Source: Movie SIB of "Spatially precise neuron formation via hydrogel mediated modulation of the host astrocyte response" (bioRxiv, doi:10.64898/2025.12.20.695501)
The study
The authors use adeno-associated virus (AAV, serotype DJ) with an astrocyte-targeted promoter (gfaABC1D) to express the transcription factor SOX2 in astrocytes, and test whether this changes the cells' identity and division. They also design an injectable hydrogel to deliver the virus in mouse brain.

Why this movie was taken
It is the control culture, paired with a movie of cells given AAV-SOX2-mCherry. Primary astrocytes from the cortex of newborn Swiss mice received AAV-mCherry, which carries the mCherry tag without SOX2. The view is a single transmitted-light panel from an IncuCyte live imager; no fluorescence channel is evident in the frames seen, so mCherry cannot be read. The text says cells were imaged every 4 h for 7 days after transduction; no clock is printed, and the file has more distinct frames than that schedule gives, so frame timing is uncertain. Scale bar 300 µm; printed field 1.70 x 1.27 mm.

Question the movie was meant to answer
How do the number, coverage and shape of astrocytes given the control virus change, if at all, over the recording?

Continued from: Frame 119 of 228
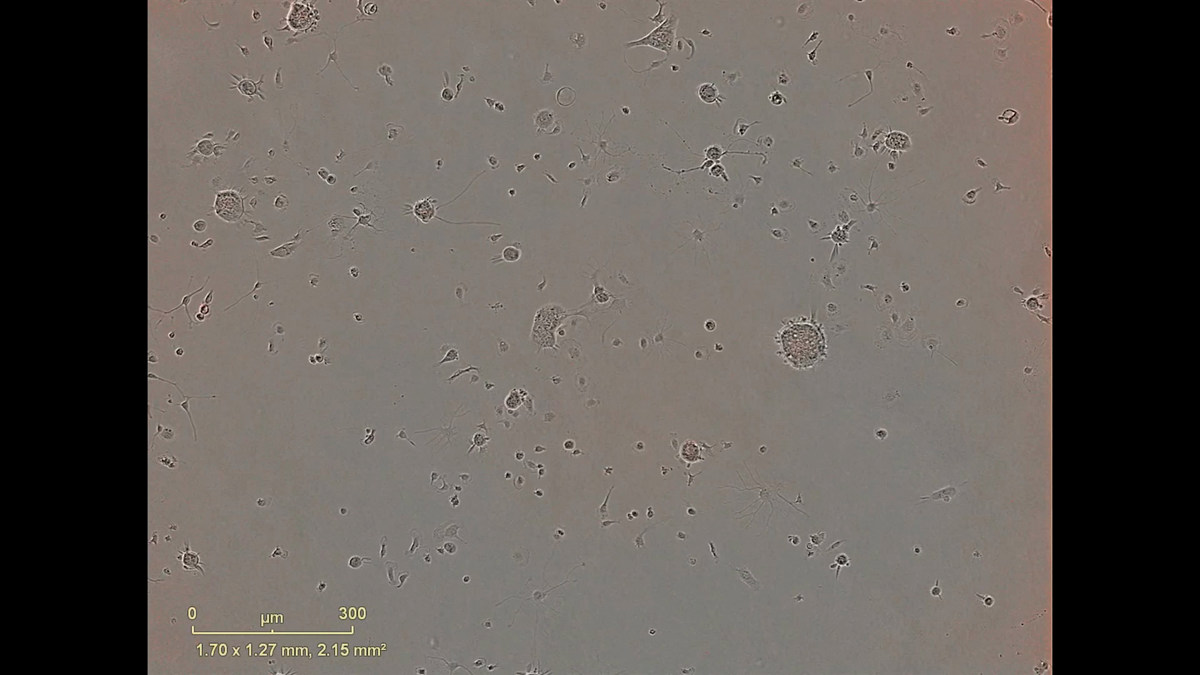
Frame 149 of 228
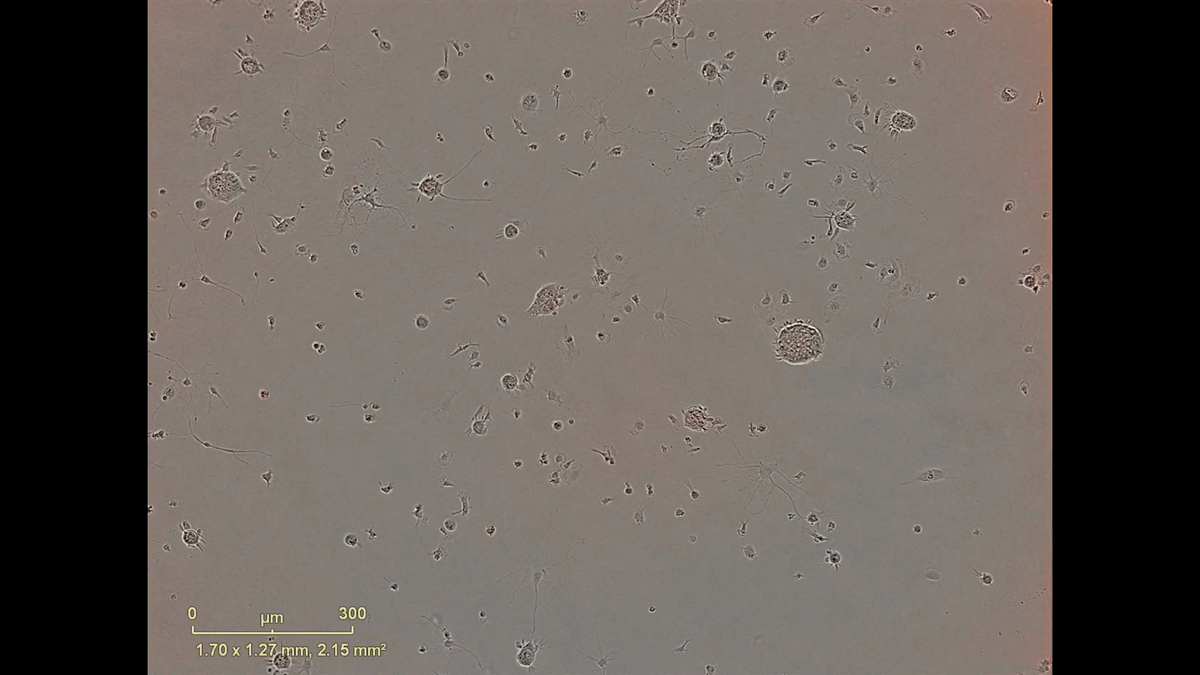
Attachment gains at several clumps in the control culture while the largest aggregate stays free. Over about five acquisitions, probably some 20 h, the spiky clump above that aggregate sends out long processes, mainly about midway. A clump below it flattens late into a ragged patch, and the mass formed by merging draws out into a spindle. New actin-driven protrusions and adhesions probably pull these clumps open, although earlier spreading reversed. Two nearly touching clumps also part to about twice their spacing.

Between the merged mass and the aggregate, a smooth, round cell present at the start gives way at the first new acquisition to two similar small bodies joined by a thin, beaded bridge. This is what late cytokinesis looks like, and it is the best candidate division so far. Only one body remains nearby an acquisition later, so a migrant stretched over two lobes is not excluded.

The largest aggregate keeps drifting, roughly 30-40 µm past its neighbours in small, steady steps. Its fringe thins to short spikes on one side, so crawling on rim cells looks less convincing and passive displacement more likely.

A ring-shaped cell near the field edge becomes a granular round body by the next acquisition, so such hollowing need not mean death. Some radial crowns persist while others fade. The substrate stays mostly bare, with no net growth.

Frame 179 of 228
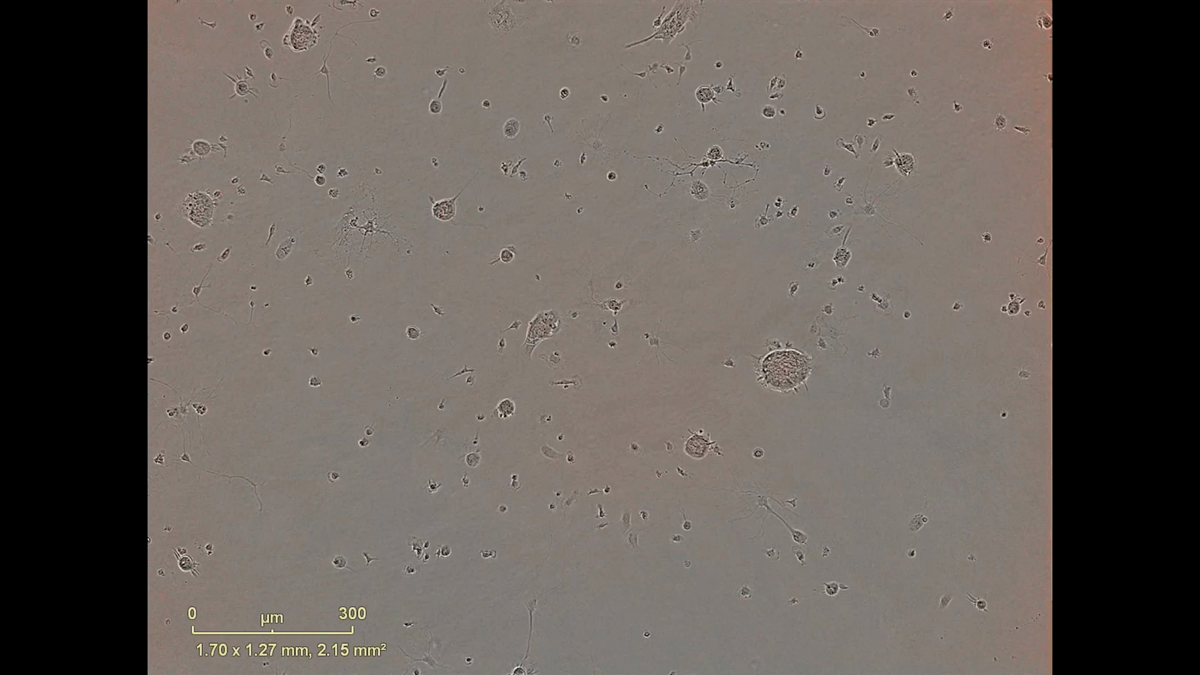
Contraction now undoes most of the anchoring I described at frame 149, over about five acquisitions (probably some 20 h). The spiky clump above the largest aggregate rounds up early, later keeping a long process on one side. The ragged patch below gathers back into a ball, and the clump with two long processes withdraws most of them late. Weak, reversible adhesions losing to actomyosin tension probably explain this. The triangular sheet near the field edge stays flat, and the merged mass stays spread, so attachment sometimes lasts.

The small cells are also settling down. About 60% now stay within 10 µm from one acquisition to the next, against 30-40% during the second day, and fewer are elongated or thinly spread. Separate bodies in the same area have fallen by roughly 15% since then, so the control is slowly thinning, not just failing to grow. Firmer attachment, exhausted medium, or a rising share of dead and dying cells could each explain this; loss by detachment or joining clumps is likely, since few cells were seen to leave or die.

A radially branched cell becomes linked to a pear-shaped body as its long curved process straightens and thickens, then holds. This suggests contact under tension, though a body migrating along the process or soma translocation is possible.

The largest aggregate drifts only about 20 µm past its neighbours and regrows longer spikes, perhaps regaining some grip. Substrate remains mostly bare, with no identifiable division.

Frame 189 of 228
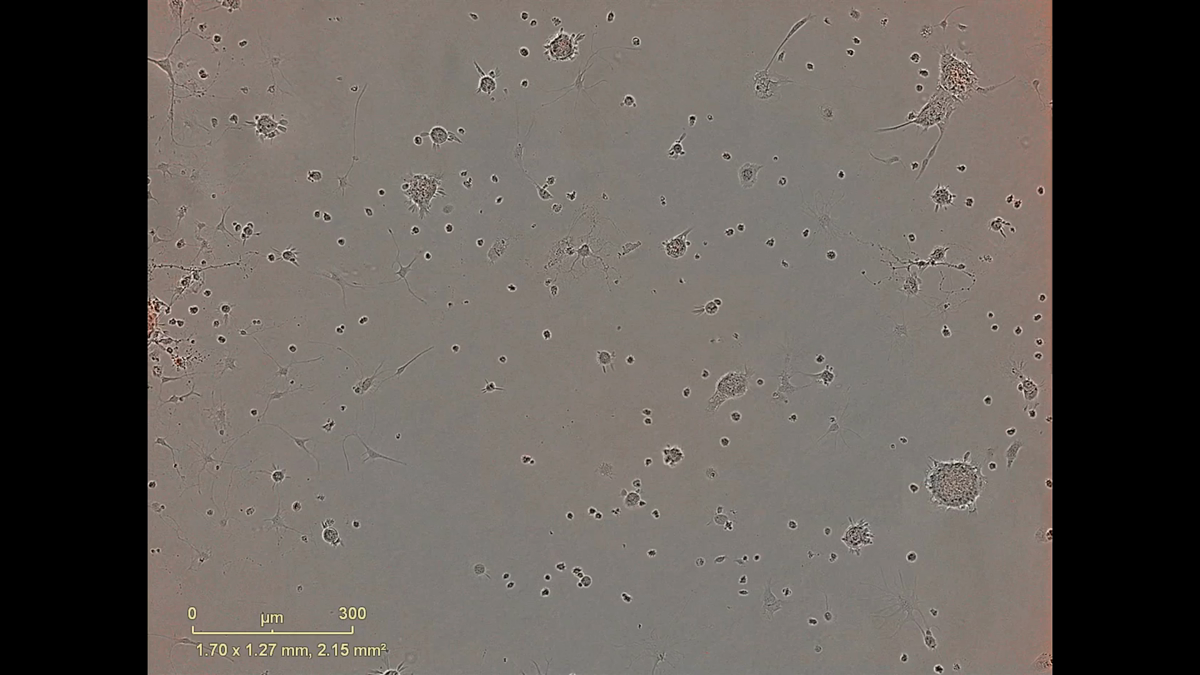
Many small cells in the control culture retract in one step. They change little across one acquisition, then at the next turn from angular, tailed or flat bodies into compact, sharply outlined ones. The landmarks shift and rotate together by about 13 degrees at that moment, so the dish or coverslip was probably moved, as at frame 7. The repeated pairing strengthens cooling, fluid shear or a medium change as the trigger, releasing weak adhesions so that cortical tension rounds the cells. The companion SOX2 culture sharpens at the same acquisitions but hardly rotates, so the handling was probably shared and some of the sharpening is optical; the loss of tails and flat margins here is not.

Better-anchored cells resist: radially branched cells keep their crowns, and the merged mass stays spread. Beside it, a compact clump parts from a faint spread cell, drawing a fine strand between them. Clumps, including a patch that had just flattened, bristle with short spikes, perhaps retraction fibres. The largest aggregate holds its place among its neighbours, so its drift has paused.

A newly exposed region holds more crowded, process-linked cells, some with beaded processes that suggest neurons, precursors or degeneration, and the edge of a dense mass with a weak fluorescence-like signal. They are not new growth; they show uneven attachment, so bare substrate describes this field only. No division is identifiable.

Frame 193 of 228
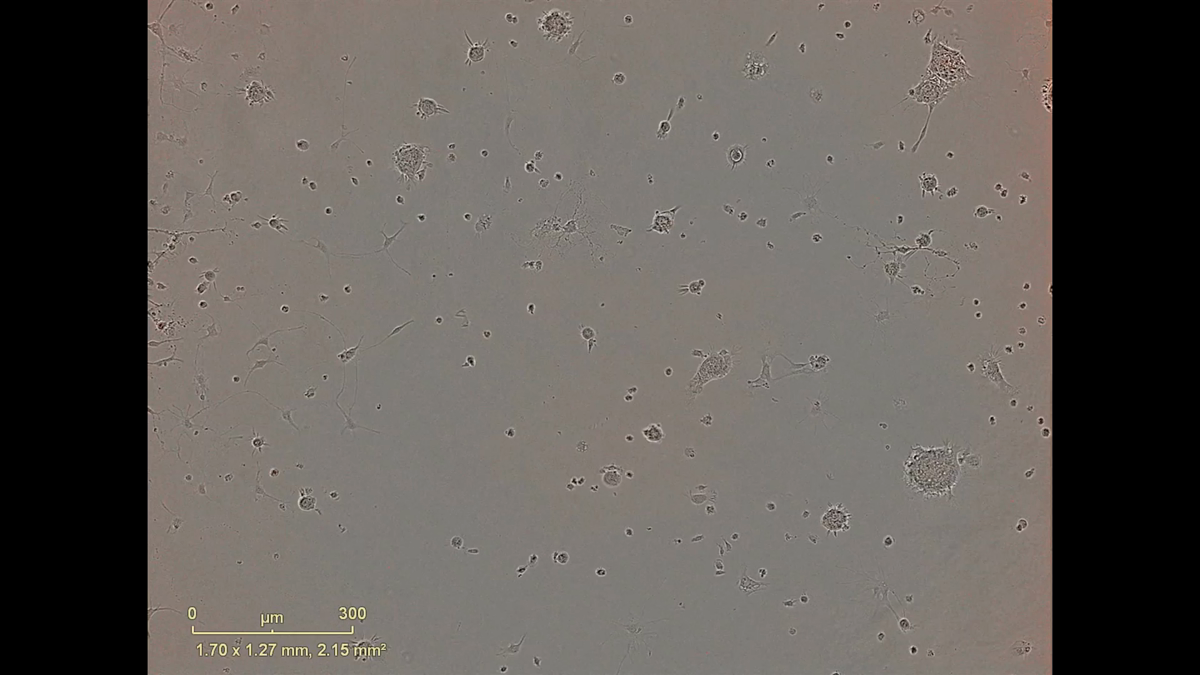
A minority of small cells re-spread in one probable 4 h step: several become angular or elongated, but most stay compact and as round as before. Outlines soften almost everywhere, so focus accounts for much of the apparent recovery. Handling may release weak adhesions that actin-driven protrusion then rebuilds, but here the rebuilding is slower than after frame 7 or has failed in many cells.

Contacts change more clearly. In the newly exposed region, two faint cells, one triangular and one branched, become joined by fine paired processes. Near the merged mass, a faint spread cell becomes distinct and draws out the strand already joining it to its compact neighbour, and a compact clump near the field edge flattens.

Other bodies retract. The clump with one long process rounds into a spiky ball, leaving a short separate spindle where that process ran; retraction fits, but so does a migrating cell letting go. The large paired clump loses its side arms and keeps one tail. One flat granular cell rounds into a ring, compatible with vacuolation, detachment or mitotic rounding, with no daughters visible.

The largest aggregate stays put among its neighbours, with a flat cell now at its rim. Free substrate remains ample, with no clear net growth.

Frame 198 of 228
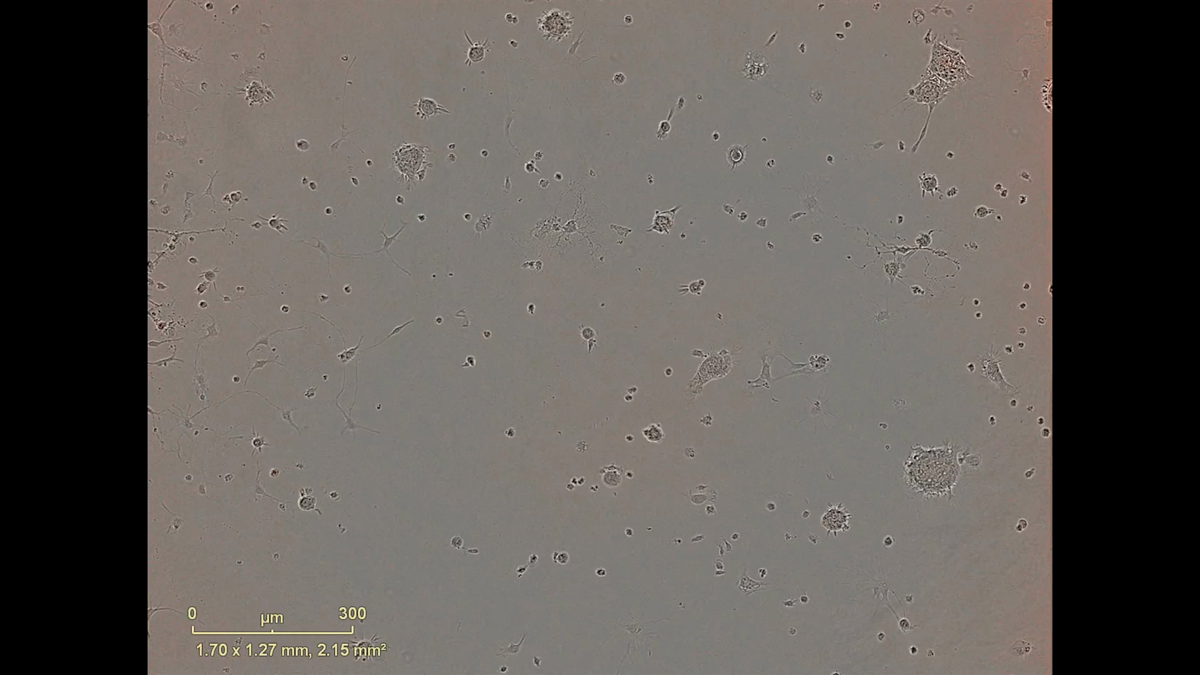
The control culture did not visibly change over this interval. The small cells that had just begun re-spreading keep the same angular or rounded outlines, the fine process linking the branched cell beside the merged mass to its neighbour holds the same course, and the flat cell at the rim of the largest aggregate stays where it was.

These cells remodelled clearly at the last image renewal, so stillness in even their thinnest processes most likely means one acquisition held across these frames, with no biological time passing. It therefore does not show that recovery from the probable handling disturbance has ended. Nor does it settle whether the ring-shaped cell is vacuolated, detaching or rounding for mitosis: its unchanged form here is not evidence of arrest. The baseline remains a sparse population with ample free substrate, no identifiable division and no clear net growth.

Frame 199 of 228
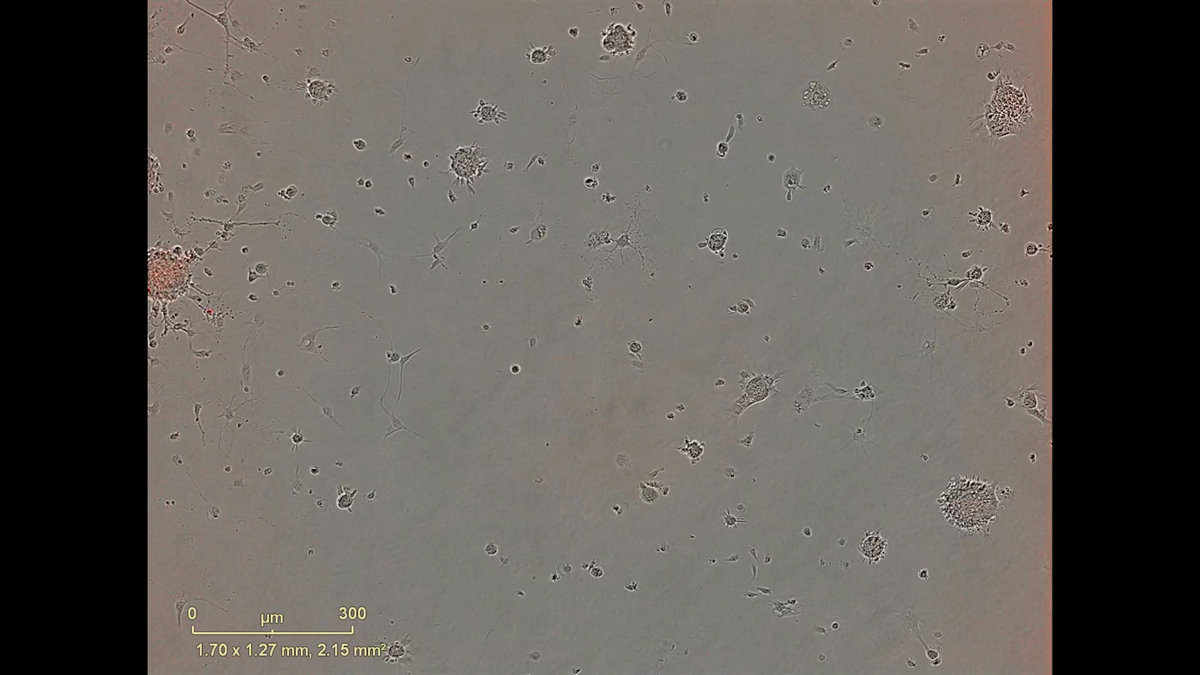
Individual cells in the control culture are remodelling in opposite directions during one probable 4 h step. A spindle cell brings its body roughly 75 µm to lie against a rounded neighbour, while long processes beyond them persist. This suggests a cell body pulled along its own process, as migrating neurons and precursors do, although retraction under tension is possible. The large paired clump withdraws its tail and condenses, and a three-armed clump rounds up. The ring-shaped cell regains processes without visible daughters, so its hollowing was probably reversible and mitotic rounding is less likely.

The field shifts and turns slightly, and outlines sharpen again, as in the companion culture at the same acquisition. Few cells change shape with it, because most small cells were already compact. This step therefore neither supports nor weakens handling as the cause of the earlier rounding.

The shift brings more of the dense, process-bearing mass into view, with a localised fluorescence-like signal and a small bright spot. It may be mCherry, though autofluorescent debris is possible; the isolated cells still show nothing comparable. The mass is not new growth, and no division is identifiable.

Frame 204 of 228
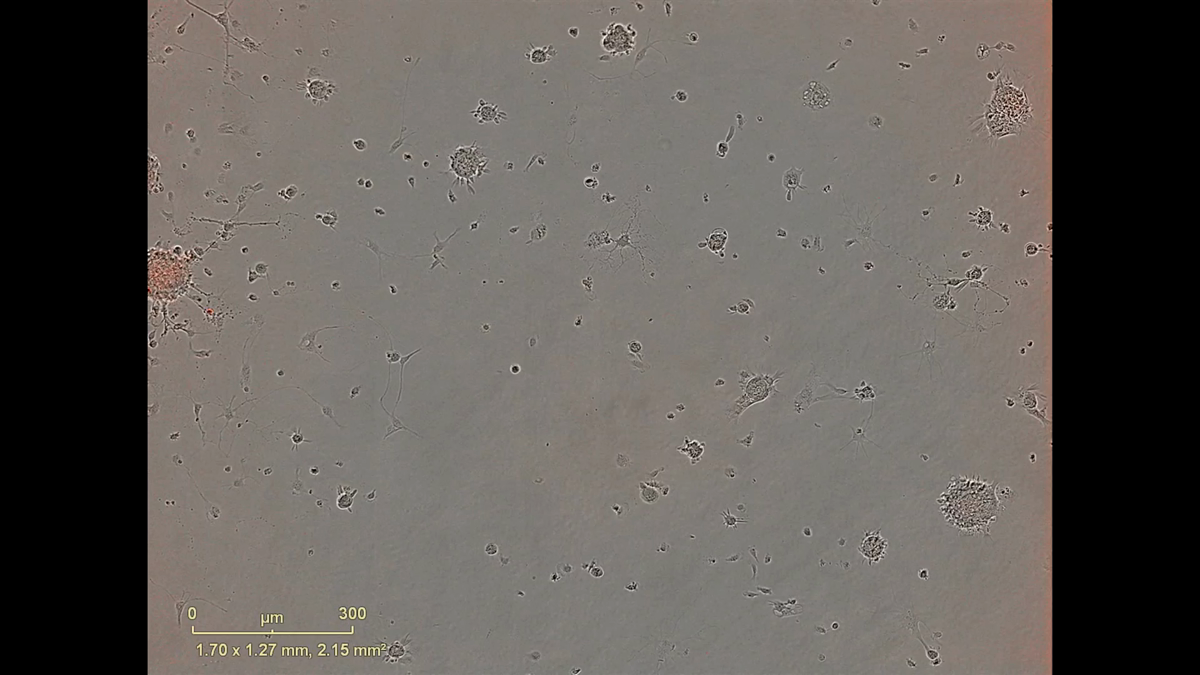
The control culture did not visibly change over this interval. The spindle cell that had drawn its body up against a rounded neighbour stays there, with the long paired processes beyond them on the same course. The radially branched cell keeps its fine crown, and the condensed clumps neither re-extend nor tighten. Because these cells remodelled clearly at the last renewal, the stillness most likely reflects one held acquisition with no biological time passing. It cannot show whether the new contact is stable or whether the ring-shaped cell's recovery will last.

The fluorescence-like signal in the dense process-bearing mass also persists, with a small bright spot beside it, but persistence within one acquisition does not separate mCherry from autofluorescence. A diffuse haze also covers cell-free substrate near the field edges, so part of the signal may be background, and I would not use it to judge transduction. The field remains sparse, with no identifiable division.

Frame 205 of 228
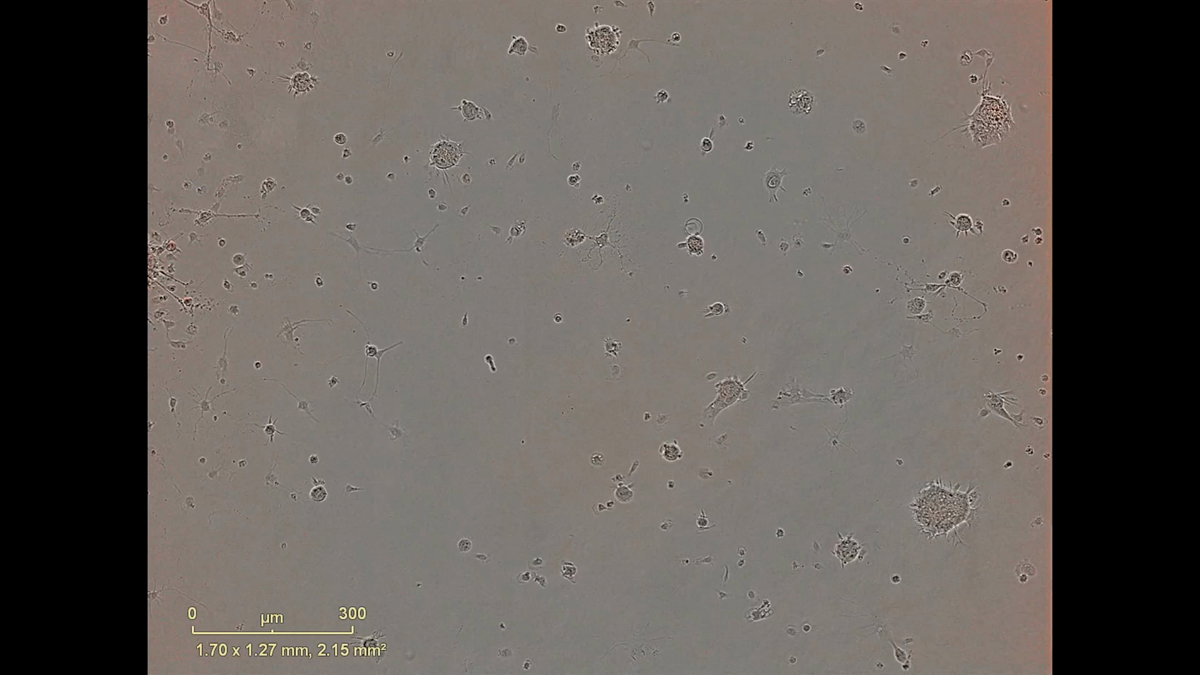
Contacts in the control culture last while individual processes come and go, over one probable 4 h step. The faint triangular cell and its branched neighbour keep the fine paired processes that joined them by frame 193. These looked faint one acquisition ago and are distinct again, so the contact is durable, but nothing shows it strengthening; the neighbour's lower arms meanwhile simplify. Elsewhere, the central radially branched cell loses part of its fine crown, probably by retraction. The spindle cell's body stays against its rounded neighbour, but the long processes below now end near separate small bodies.

A small dome on one rounded cell has swollen into a translucent sphere, compatible with a large bleb or swelling, perhaps early degeneration. One round cell isolated near mid-field becomes a two-lobed pair. It is a candidate for division, but elongation or an arriving neighbour fits too.

Clumps diverge: some smooth or round up, while the largest aggregate becomes more angular with longer spikes. The fluorescence-like mass mostly leaves with another field shift, so its dimming means nothing. Coverage remains sparse.

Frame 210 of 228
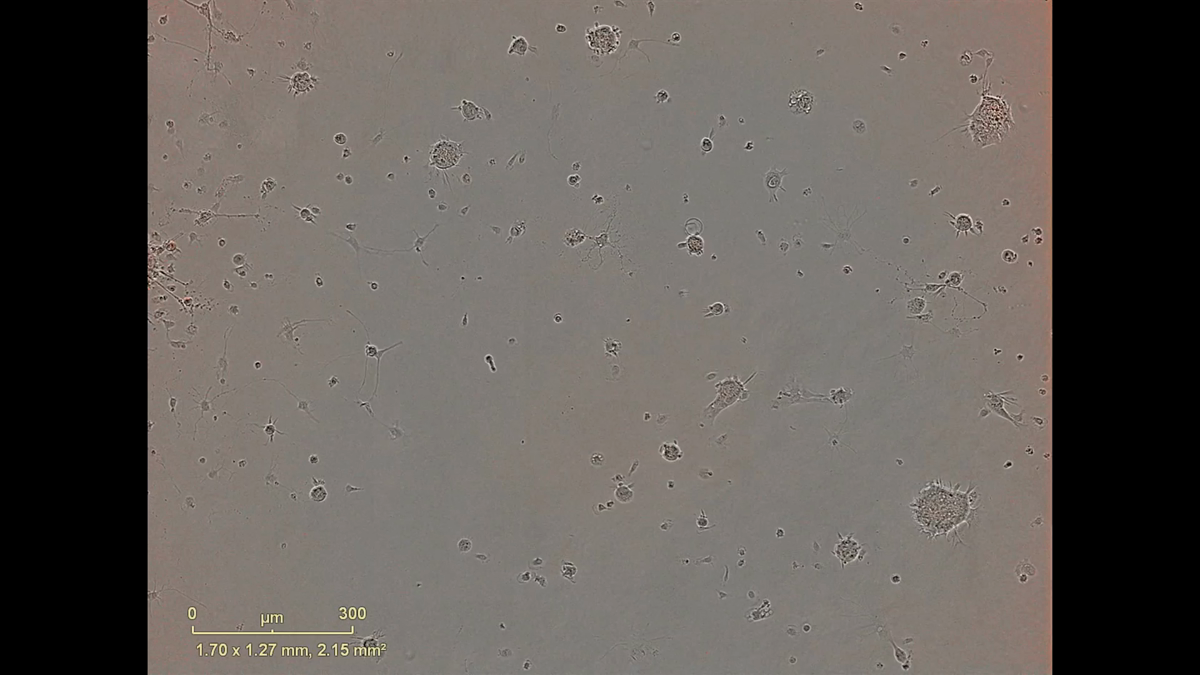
The control culture did not visibly change over this interval. The two-lobed pair near mid-field keeps its spacing and outline, the translucent sphere still protrudes from the same rounded cell, and the process joining the triangular cell to its branched neighbour holds its course. The long spikes of the largest aggregate and the thin arms of the radially branched cells are equally still.

Because several of these structures had just been remodelled at the last image renewal, this most likely remains one held acquisition, with no biological time passing. The pair therefore stays only a candidate division: daughters that separate and re-spread would support it, whereas a return to one body would favour elongation or a passing contact. Likewise, the sphere's persistence here does not show whether it is a bleb that will be reabsorbed or swelling that leads to death. The baseline is still sparse, with ample free substrate and no clear net growth.

